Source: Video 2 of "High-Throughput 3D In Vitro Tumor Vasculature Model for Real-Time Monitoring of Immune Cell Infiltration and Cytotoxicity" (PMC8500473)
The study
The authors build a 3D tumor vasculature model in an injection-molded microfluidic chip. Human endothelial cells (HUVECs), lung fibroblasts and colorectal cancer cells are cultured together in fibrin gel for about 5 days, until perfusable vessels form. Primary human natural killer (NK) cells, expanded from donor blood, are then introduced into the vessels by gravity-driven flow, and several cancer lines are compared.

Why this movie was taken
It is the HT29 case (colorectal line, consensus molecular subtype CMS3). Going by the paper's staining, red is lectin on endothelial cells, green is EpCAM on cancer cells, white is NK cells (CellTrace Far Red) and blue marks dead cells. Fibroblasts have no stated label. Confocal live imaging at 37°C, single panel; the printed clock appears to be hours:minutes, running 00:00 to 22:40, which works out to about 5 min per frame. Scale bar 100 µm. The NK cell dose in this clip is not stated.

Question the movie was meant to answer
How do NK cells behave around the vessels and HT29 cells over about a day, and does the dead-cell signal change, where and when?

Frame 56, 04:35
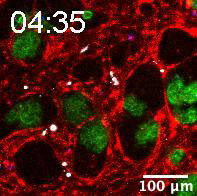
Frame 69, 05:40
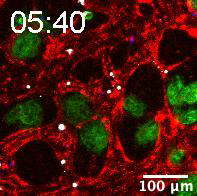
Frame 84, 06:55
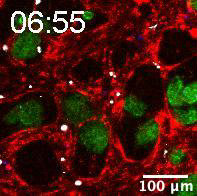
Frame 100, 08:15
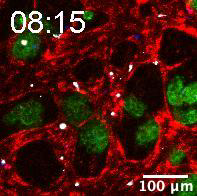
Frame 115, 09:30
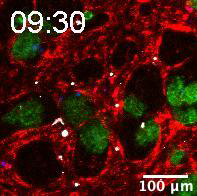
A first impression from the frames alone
Sessile NK cells shrink and appear to shed CellTrace-positive specks without gaining clear dead-cell signal. Seen: several NK cells that stay put for hours become smaller and dimmer. The round cell below the small empty island is clearly larger at 00:35 than at 11:35. The central triplet opens into three bodies surrounded by tiny CellTrace-positive specks at 04:30-05:40. The lower pair is reduced to small dots by about 12:20. Freshly seen crawling cells stay larger and brighter at the same times, so uniform bleaching is a poor explanation. Inference: the first NK cells to lodge in vessels may bleb, fragment or be consumed by endothelium without detectable membrane failure, so the effective NK dose would fall during the assay. The notes read the triplet opening as de-adhesion only. Slow loss of focus is the main alternative.

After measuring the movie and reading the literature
Some stationary immune cells shrink; cause untested
In one movie of lab-grown blood vessels, four of nine resting natural killer cells shrank to small dots over a day while five did not, and bright specks were counted beside only two of the four, so slow break-up is possible but loss of focus or dye is not ruled out.

The tests that would decide this are missing: z-stacks, unclipped dye intensity and a death marker for NK cells. What follows is a count of apparent sizes.

Nine NK bodies rest in the HT29 clip at or near its start. Four lose more than half their area: the lower-left pair, together 60 pixels falling to 36 by five hours and ending as bodies of 6-7 and 2 pixels, the central-left cell (23 to 8) and the far-left cell (12 to 2). Five do not: the large round cell, three triplet members, and one cell followed only to frame 78.

The first reader's report therefore holds in part. The round cell does not shrink. The triplet chiefly comes apart, and its top member shrinks and regrows. Crawling cells also lose about a third of their area as a population here, and similar losses occur in the three other full-length movies, so general signal loss exists.

Bright specks appear beside the triplet and the pair and seldom beside the round cell, but an unrelated control box also gained specks in mid-movie. Shrinkage together with counted specks applies to two of nine bodies. The triplet has specks without lasting shrinkage, and the other two shrinking cells were not scored.

Dimming tests are split. One pair body loses its dim rim as it shrinks, which favours true size loss; the other first keeps its rim, which favours dimming. Three shrinking bodies follow mean lectin brightness, as focus or staining drift would predict. Dead-cell stain cannot be read inside white cells, though one triplet cell carries a blue edge for some hours.

In a second HT29 movie one pair sheds specks and dwindles, yet none of six cells followed throughout lost half its area. SW48 gave none of two; LoVo gave two uncertain candidates.

Fragmentation of a minority of resting cells remains the best single guess, at about 0.4; leaving the focal plane and dye loss together are about as likely. Endothelial uptake is untested; a review confirms only that endothelium can clear apoptotic cells. The parts of the source paper that were read, with Figures 5 and 6, do not report NK loss; Figures 1-4 and the images of Supplementary Figure 3 were not opened. The finding is a modest caution about dose and nothing more.

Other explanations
1) Leaving the imaged plane or squeezing through the wall: 0.3 as main cause. For: regrowth, lectin correlation, no z data. Against: neighbours constant; lateral specks. 2) Bleaching, dye dilution or dye loss, hidden in brighter saturated cells: 0.2. For: crawling-cell areas fall in all four full-length movies (S2 20 -> 13, Video 1 36 -> 27, Video 3 32 -> 23, Video 5 21 -> 14 px), LoVo peak 202 -> 172; one rim test fits. Against: pair loses far more; 2.5-fold digital dimming takes 21 px only to 13, a weak test because pixels are clipped. 3) Endothelial engulfment: 0.05, no test possible here. 4) Remainder: mixed or unknown. Separately, triplet opening as plain de-adhesion with trailing debris: 0.8 for that group.

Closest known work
Nearest opened besides the source: PMC5712531 (passages), a review stating that endothelial cells can act as non-professional phagocytes of apoptotic cells; no NK cells or chip, and it bears only on the engulfment idea. PMC8500473 (source, opened): same movies, effect not mentioned in what was read. PMC4490561 (abstract opening in a check, not opened): time-lapse of apoptotic monocytes shedding beads as apoptotic bodies; similar appearance, but established apoptosis in monocytes. PMC10563152 (abstract only): apoptotic bodies detected in time-lapse. PMC4820656 (opened by keyword): no match for NK death terms. Left as new: only the description of resting NK cells dwindling in an engineered vessel, in 4 of 9 bodies here plus one pair in Video 1, cause unknown. Seven searches used, so absence from print is weak.

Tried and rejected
Round-cell shrinkage: absent. Uniform bleaching as sole cause: weakened by stable cells but not excluded, since they are the most saturated. Rim test for dimming: split, one pair body for, one against. Speck localisation: control box also rises, whole field 7.9 -> 10.95 per frame, so 'local shedding' is not secure. Automatic survey in Videos 3 and 5: hits included cancer clusters and crowded NK groups, so no rate quoted. S2 crop against Video 1: best score 0.26, treated as a different field. Blue object at left edge, frames 69-149: lies beside NK cells that pass, does not clearly replace one. Frame drift 1-2 px, too small to explain area loss but consistent with small stage movement.

